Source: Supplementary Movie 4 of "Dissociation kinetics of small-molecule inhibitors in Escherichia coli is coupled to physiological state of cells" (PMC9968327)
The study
The authors use Hoechst 33342 (HCT), a benzimidazole compound that binds DNA, to follow how a small-molecule inhibitor binds to and leaves its target inside living Escherichia coli, under different growth conditions and drugs.

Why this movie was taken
It is the transcription-inhibition condition. Wild-type E. coli (NCM3722) were pre-incubated with 1 µM HCT for 1 hour, then with 10 µg/ml rifampicin (a transcription inhibitor) for 3 hours, and moved to a 1.5% agarose pad with glucose, NH4Cl and rifampicin but no HCT. Grey is probably phase contrast, with cells dark; green is HCT fluorescence (really blue), which reports HCT bound to DNA. Panel a is the wider field (bar 5 µm). Panel c enlarges the cell at lower right of a, with brightness adjusted; panel b appears to enlarge another cell from a, probably also adjusted (bars 2 µm). Green levels should not be compared between panels. The printed clock runs from 4 to 76 min in the frames supplied; time zero is not stated.

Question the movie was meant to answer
What happens to the HCT signal in individual cells over time in HCT-free medium when transcription is inhibited?

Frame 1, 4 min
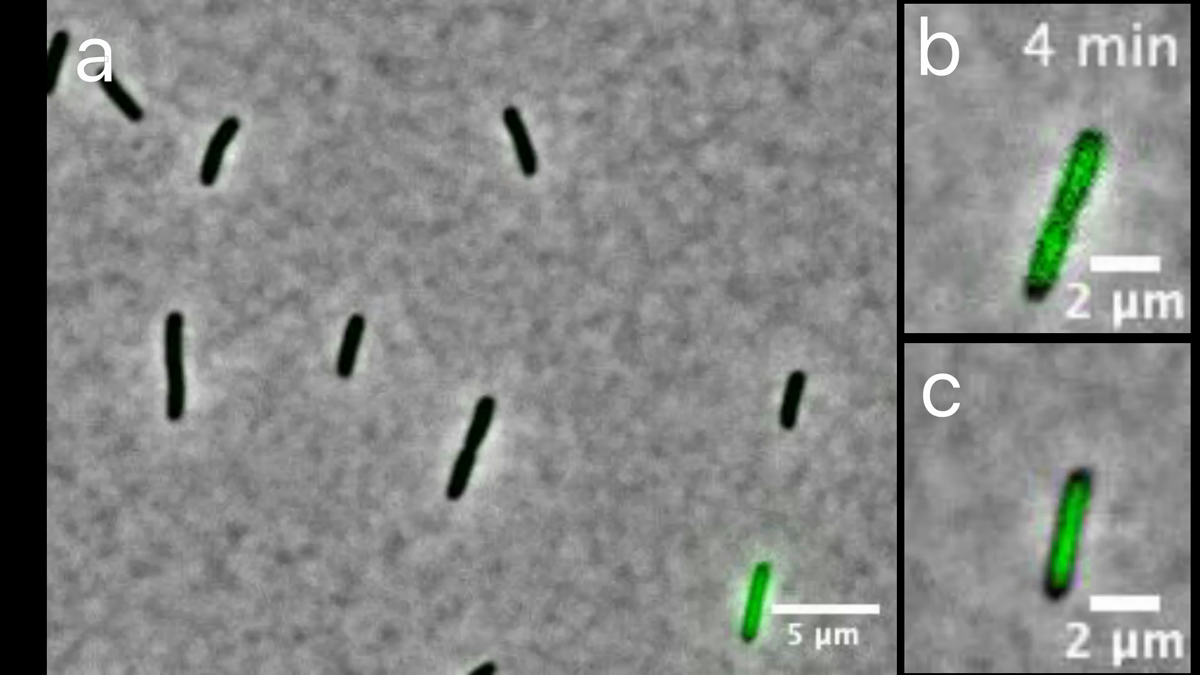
Each E. coli cell here is a small open system for a DNA-binding drug. HCT crosses the envelope and binds in the minor groove of the nucleoid's DNA, where it fluoresces strongly. In other work on E. coli, cells hold little HCT only while TolC-dependent efflux works (PMC8406135), so bound signal depends on entry, export, binding and release. Rifampicin stops RNA polymerase from starting new transcripts, which over three hours should deprive the cells of new mRNA, and so of new proteins, including pumps. How completely is uncertain, because 10 µg/ml is barely above the 8 µg/ml inhibitory concentration reported for one K-12 strain (PMC10782999). With HCT absent from the pad, the experiment asks whether bound drug leaves the DNA and the cell when gene expression is held back.

At 4 min one exceptional cell (enlarged in c) holds far more DNA-bound HCT than the rest. Its neighbours are not empty: at a setting scaled to the bright cell each gives a faint signal, and the cell in b, about 5.3 µm long and matching the constricted one in a, is probably typical of them. In c the HCT fills the cell's core and spares the poles, as expected of a nucleoid. In b it forms two lobes with a dip at the waist, probably two nucleoids. The bright cell may have weak efflux, low membrane energy or a damaged envelope; one frame cannot separate these.

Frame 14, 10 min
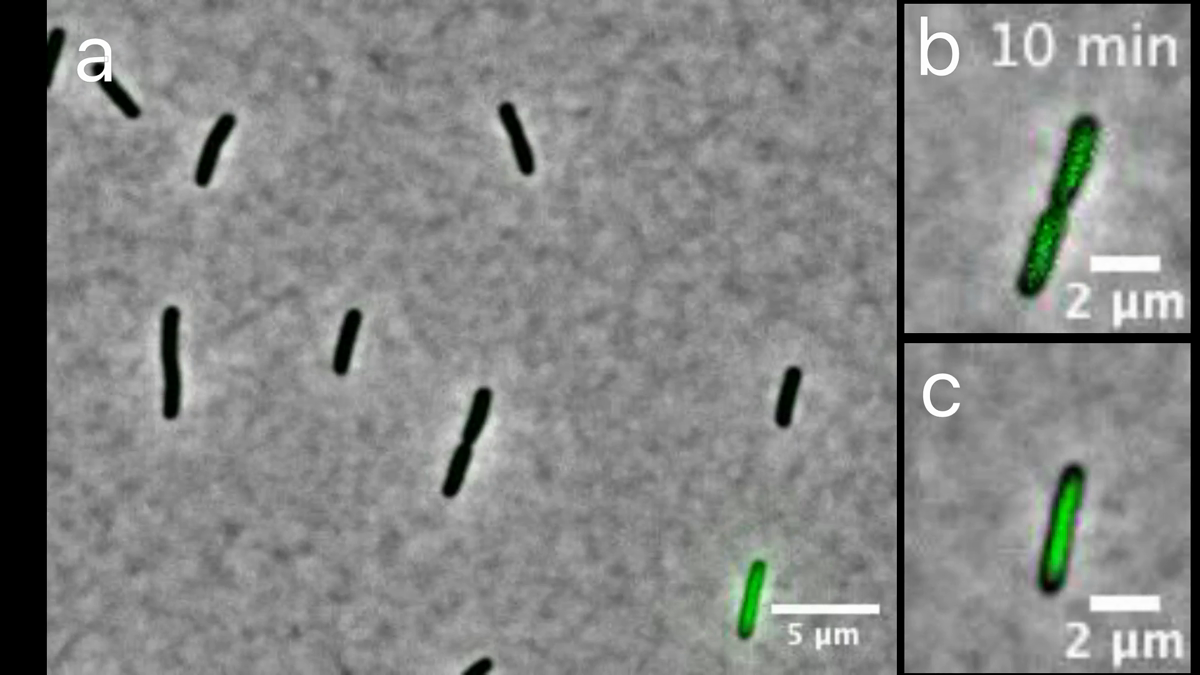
The ordinary cells are losing DNA-bound HCT while they grow, and the cell enlarged in b is also dividing. Its waist deepens steadily from 4 to 10 min, presumably as the FtsZ-guided machinery builds septal wall. Its displayed HCT falls by roughly a third and clears most at the waist, leaving one domain per half, consistent with two segregated nucleoids. The fainter signal in the neighbouring dim cells falls over the same minutes, by about a quarter to a half, so b represents a common behaviour.

Every fully visible cell except c lengthens by about 4–7% in these 6 min. Rifampicin has therefore not stopped growth; inhibition may be incomplete, or the cells may be using pre-existing proteins. Growth this slow cannot dilute the drug fast enough to explain the fading. Release from DNA followed by export through existing pumps is a likely cause, though bleaching or focus could contribute. The cell in c loses only about 5% and does not grow, which fits poor export or a compromised cell. Because it receives the same exposures, its small loss suggests that bleaching is minor so far, unless the display cuts off much of the weak signal in the others.

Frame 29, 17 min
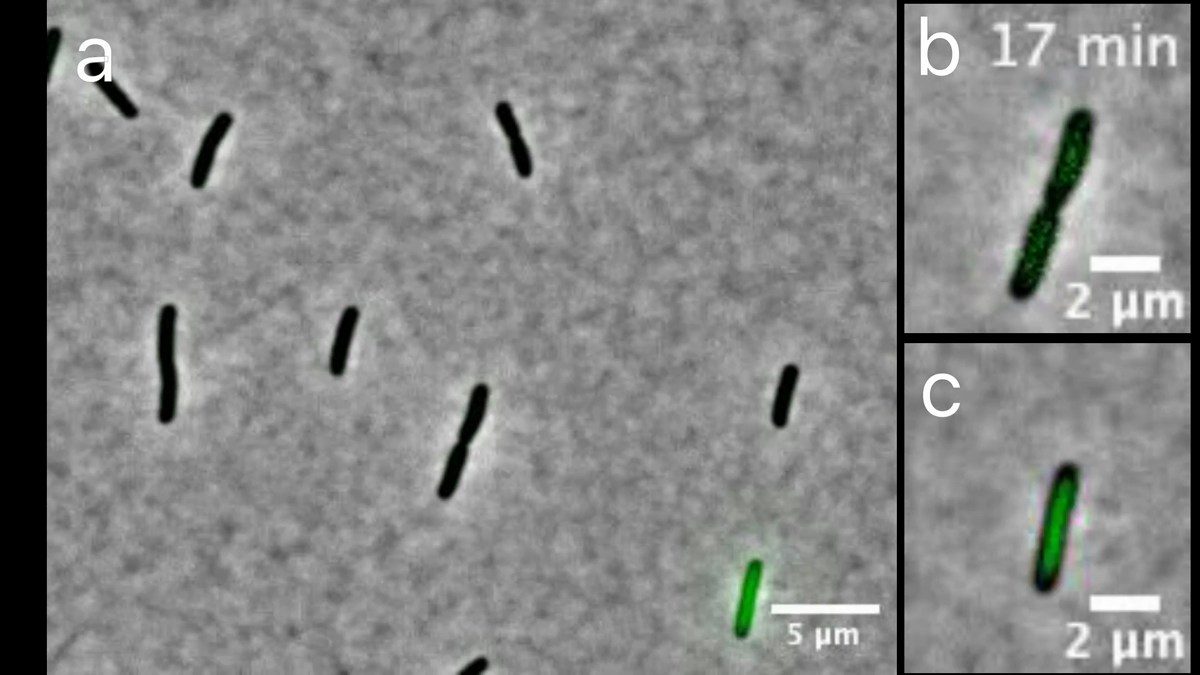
Bound HCT keeps falling in every cell, but at very different rates. From 10 to 17 min the cell in b loses well over half of its displayed signal, leaving a faint, grainy remnant in each half, and the weak signal of the other ordinary cells fades too. The cell in c now dims clearly, by about 13% at panel a's setting, yet still fills the nucleoid. Probably drug keeps coming off the DNA and, with none outside to replace it, leaves through pumps made earlier or by leakage, with c exporting it more slowly. Bleaching from the shared exposures could account for c's small fall; it would not readily explain the much larger one in b, although display cut-offs exaggerate the loss of weak signals.

The cell in b lengthens by only about 5%, so dilution remains a minor contributor, and its halves stay joined at the narrow waist. A second cell, in the upper part of the field, develops a clear mid-cell constriction, and the other ordinary cells also lengthen, so wall synthesis and division machinery are working in several cells despite rifampicin. The cell in c still shows no growth.

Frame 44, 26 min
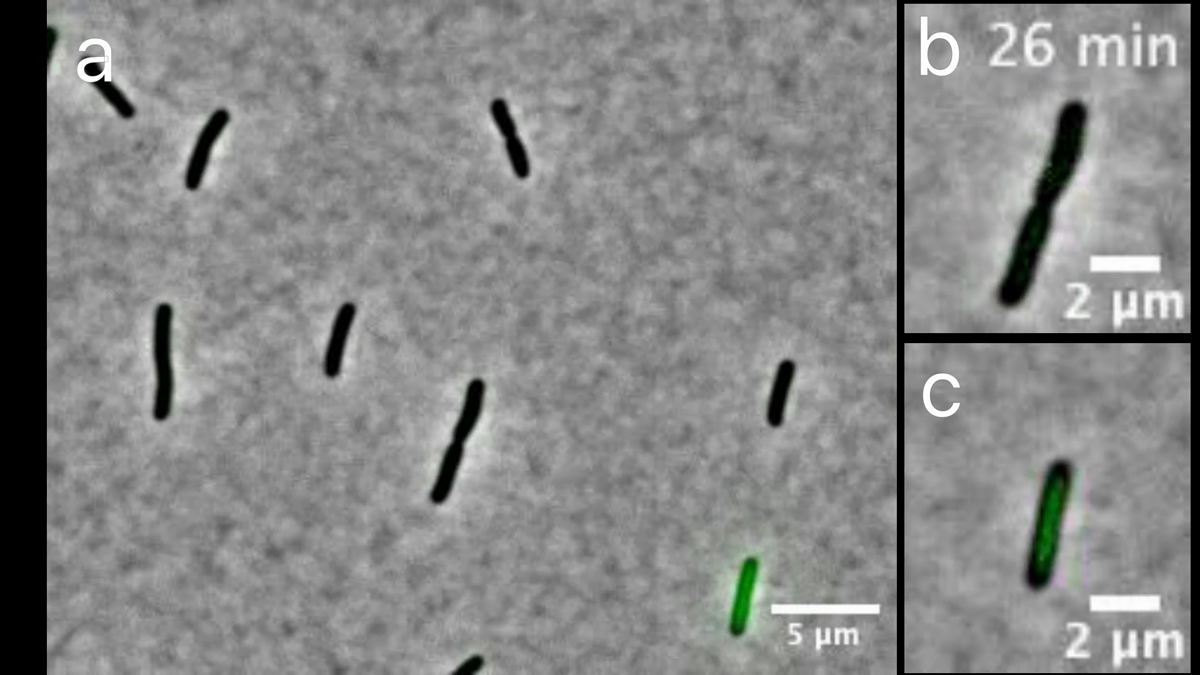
The dividing cell in b has now lost almost all its detectable DNA-bound HCT: the grainy signal in each half fades steadily from 17 to 26 min to less than a tenth of its displayed level at 4 min. It lengthens by roughly 8%, so growth still dilutes the drug far too little. The cell in c dims by only about another 14% at panel a's setting and does not lengthen. Both cells receive the same exposures, so bleaching alone should remove similar fractions; the deeper loss in b favours release and export, or leakage, at cell-specific rates, although display cut-offs could exaggerate the contrast. In the study's chloramphenicol movie, cells that do not grow at all lose their HCT with a half-time near 9 min, so dilution is not needed for such loss.

Envelope growth continues in several cells, and the upper constricted cell shows a clearer waist, while b's halves remain joined. The long dim cell on the opposite side of the field from c behaves differently. It lengthened by about 10% up to 20 min, then stops and contracts by about 3–4%, as if it had lost turgor. The cell at the lower edge begins to gain a faint signal from 20 min while its neighbours are still losing theirs, which bleaching cannot produce.

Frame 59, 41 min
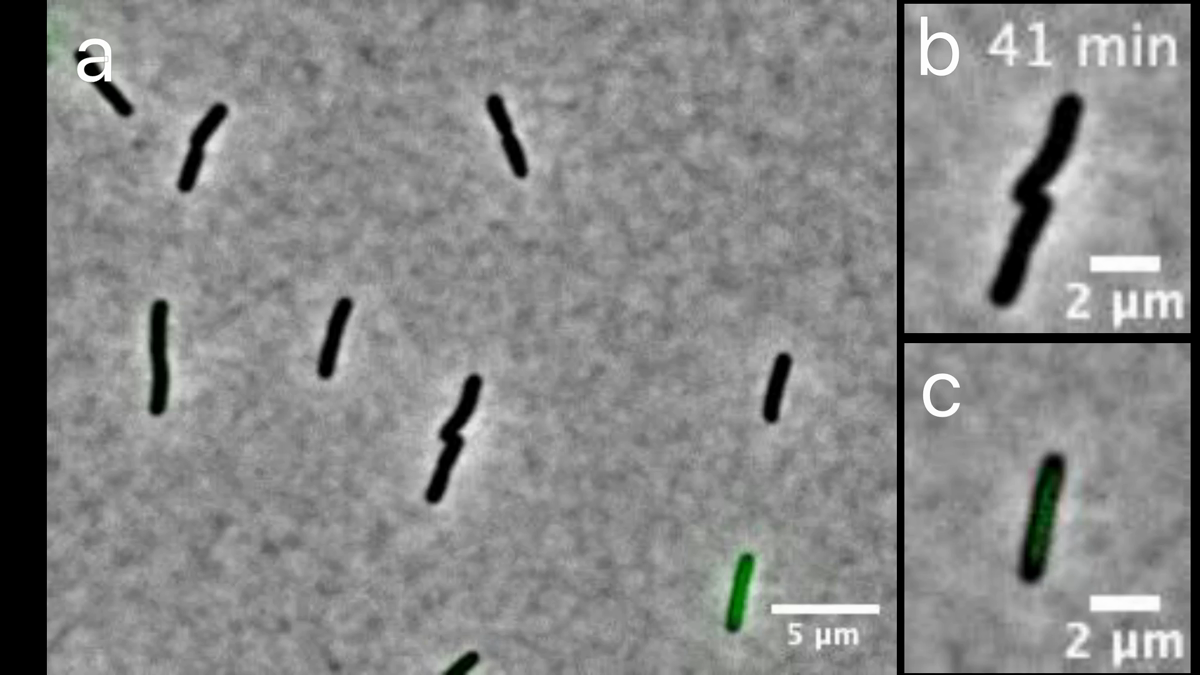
The cell in b has finished, or nearly finished, dividing. Its waist sharpens through 36 min, then by 41 min the halves are offset and their new poles overlap side by side. Septal amidases have probably split the shared wall, letting the still-elongating daughters slip past each other in the confining agarose. No DNA-bound HCT is detectable in either, and by 41 min none remains in most other ordinary cells. A second cell in the upper part of the field now pinches and kinks at mid-cell, so division continues in several cells despite rifampicin.

The cell in c neither grows nor divides. It looks grainy in its own panel, but in a it still shines at about 60% of its 4 min level, so most of its HCT probably remains bound and its loss is slow.

Two cells now move the other way. The long cell, which has stopped elongating, and the cell at the lower edge both gain signal steadily, roughly doubling between 26 and 41 min. Bleaching cannot produce a gain, and a steady rise is unlike a focus flicker. Their export may be failing, so that their DNA again binds drug shed by neighbours; autofluorescence from ailing cells could also explain so weak a signal.

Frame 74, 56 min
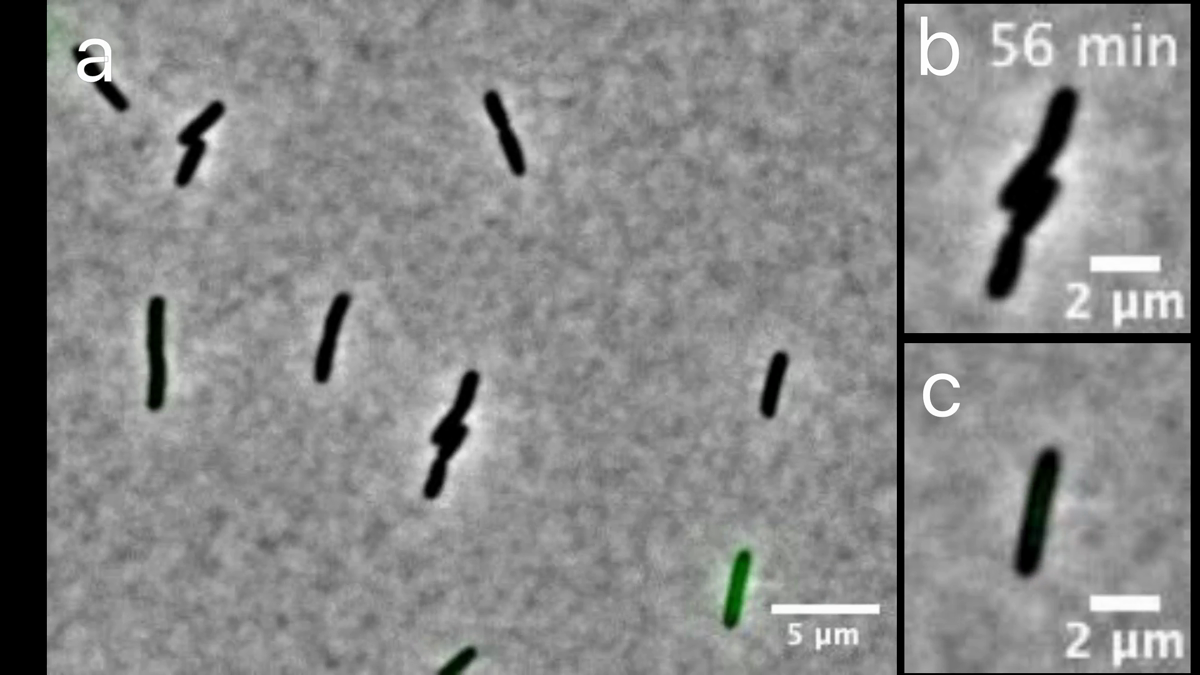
The daughters in b are still growing, and the lower one is very probably entering another round of division. The pair's overall span hardly changes, but the new poles slide further past each other and the pair's visible area rises by about 9%, so elongation is going into the overlap. A waist near the lower daughter's middle, already shallow at 41 min and then clear of the sister's pole, narrows from roughly 0.6 to under 0.5 µm by 56 min, as a septum would. Sustained growth and renewed division suggest that some transcription continues; in other work the E. coli outer membrane limits rifampicin entry (PMC10782999). The medium-length cell lengthens by roughly 10% and starts to constrict at mid-cell. The recently kinked upper cell has largely split, its halves offsetting by 46 min.

The short cell nearest c grows until 46 min, then abruptly stops and contracts by about 5% at 51 min, much as the long cell did earlier. The long cell's signal persists without growth, and the lower-edge cell brightens further. The non-growing cell in c nearly disappears in its own panel but keeps about half its starting signal in a; slow release, leakage and bleaching could each contribute.

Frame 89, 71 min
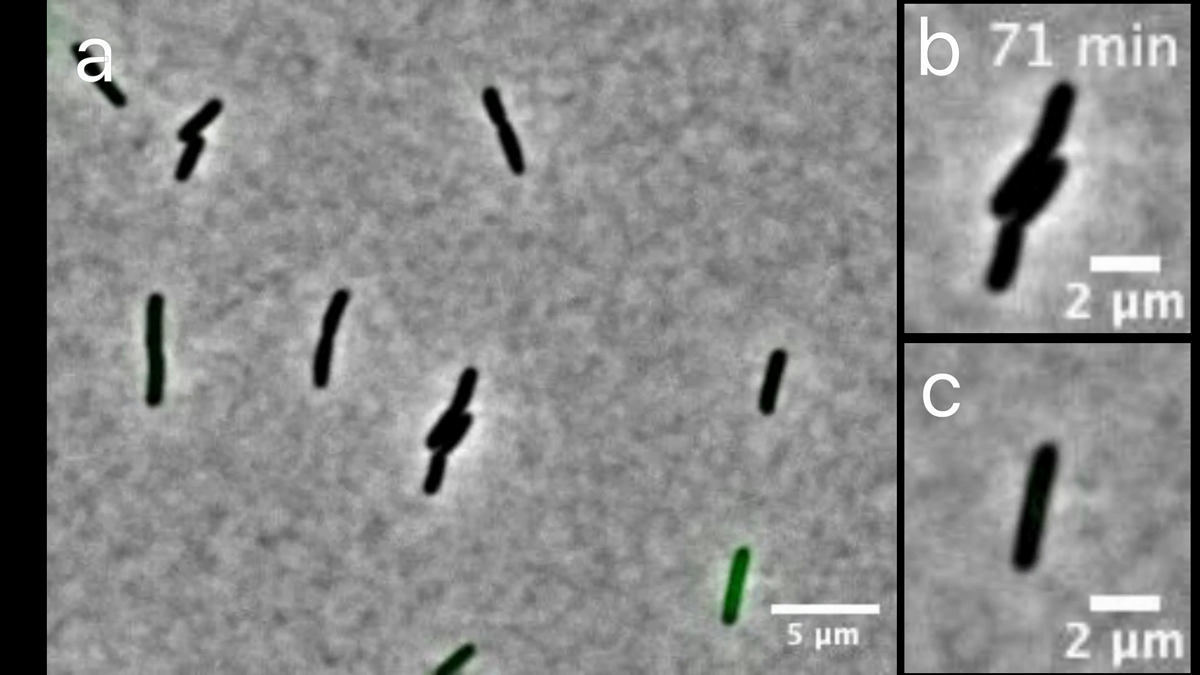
Cells that keep growing here stay clear of HCT, while cells that have stopped growing gain or hold it, so the split may be one of physiological state. The daughters in b add nearly another 10% of area, and the lower one's waist is narrowest at 66 min before the sister's new pole grows down beside it and partly hides it by 71 min. The medium-length cell also lengthens by about 10% and its waist deepens. None shows detectable HCT.

The long cell and the lower-edge cell keep brightening, and the short cell nearest c, which no longer grows, acquires a faint signal between 56 and 71 min. Both followable cells, long and short, stopped and contracted before their signal rose. The separated upper pair also stops enlarging after 61 min and contracts slightly by 66 min. The cell in c dims only slightly and still has nearly half its starting signal in a.

Probably weaker metabolism supplies less proton-motive force to the pumps. In other work on E. coli given a protonophore, cells with collapsed proton-motive force were bright with HCT and did not grow, while growing cells stayed dim, and single cells switched from dim to bright (PMC8406135). That fits here, but membrane energy is not reported in this movie.

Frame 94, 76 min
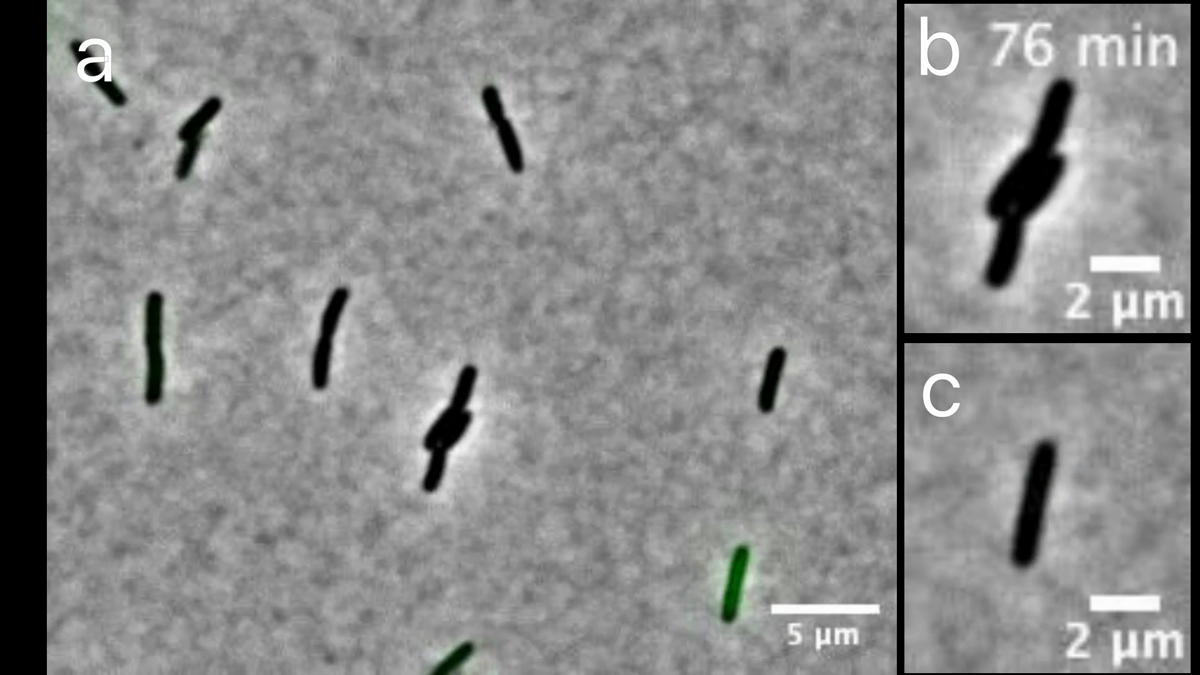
One daughter of the recently divided pair in the upper part of the field has probably lost envelope integrity. By 76 min its body is paler and less dense in phase contrast than its sister's, and it carries a faint HCT-like signal. Loss of cytoplasm through a ruptured wall, perhaps at a faulty septum, would explain the paleness. Collapse of the proton-motive force would stop export and let its DNA bind traces of drug shed by other cells. The paleness shows at only one time point, so defocus remains possible, but neighbouring cells stay dark and sharp.

The other constricted upper cell gives a related picture without rupture. Its upper half has stopped growing and now gains a faint signal, while its lower half keeps elongating and stays dark. The septum has probably already separated the two cytoplasms, so each half keeps its own energy state although they still look joined. Having divided recently does not keep a cell clear of HCT, whereas an intact, energised envelope might.

The sisters in b and the medium-length cell remain free of detectable HCT, with little further growth. The non-growing cell in c falls below detection in its panel but keeps about 46% of its 4 min signal in a, so its loss remains slow and incomplete despite drug-free medium.

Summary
HCT bound in the minor groove of *E. coli* DNA fluoresces. How much stays bound depends on binding, release, leakage and export; in other work low HCT in *E. coli* requires TolC-dependent efflux (PMC8406135). At 4 min one exceptional cell (c) outshines the rest, but the ordinary cells also hold HCT, as b shows. With no drug in the pad, b falls to near invisibility by 26 min as it constricts, its daughters separate by about 41 min, and most other ordinary cells lose their weak signal by then. The cell in c does not grow and loses HCT slowly: it fades from its own panel by 76 min yet keeps about 46% of its starting signal in a.

Rifampicin has not stopped growth. Every fully visible cell but c lengthens at first, and the medium-length cell near b gains about 60%. Later, some cells stop. The long cell grows about 10% by 20 min, then contracts slightly and regains signal from about 26 min. The short cell nearest c grows about a quarter by 46 min, contracts at 51 min and gains a faint signal by 66–76 min. Cells that keep growing stay dark.

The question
The movie answers it for ordinary cells: their bound HCT falls within about 30–40 min, with an initial half-time near 9 min in b, although rifampicin is present. Dilution is too slow to explain this, and bleaching alone is unlikely, since c, under the same exposures, lost only about 28% by 26 min. Release followed by export or leakage fits. The study's chloramphenicol movie supports this, because cells that do not grow lose HCT at a similar rate. The slow fall in c follows the number of exposures (4–5% each) at least as well as time, so bleaching could explain much of it. Hidden display cut-offs could exaggerate the loss of weak signals. Continued growth makes the extent of transcription inhibition uncertain, and without an untreated HCT-loss movie to compare, what rifampicin changed cannot be shown.

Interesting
First, cells elongate and divide after three hours in rifampicin, and b's lower daughter very probably starts another division. The dose is close to a reported K-12 inhibitory concentration of 8 µg/ml (PMC10782999), so incomplete inhibition is the simplest guess; resistance or existing proteins could also explain it. Nascent-RNA labelling with growth tracking, a dose series and *rpoB* sequencing would test this.

Second, the long and short cells stop, contract by about 3–6%, and only then gain signal. I am fairly sure of the order, less sure that the signal is HCT. Loss of turgor and proton-motive force, then uptake of drug shed by others, would fit: HCT-bright, non-growing *E. coli* in other work had lost it (PMC8406135). A membrane-potential dye, unstained controls and a *tolC* mutant would test it.

Third, at 76 min one daughter of the upper pair turns pale and tinted, and in the other constricted upper cell one half gains signal while its still-joined sister half grows and stays dark. The second suggests the septum has already sealed. Confidence is low for the rupture, moderate for the split halves. Longer imaging with propidium iodide and a focus series would test both.

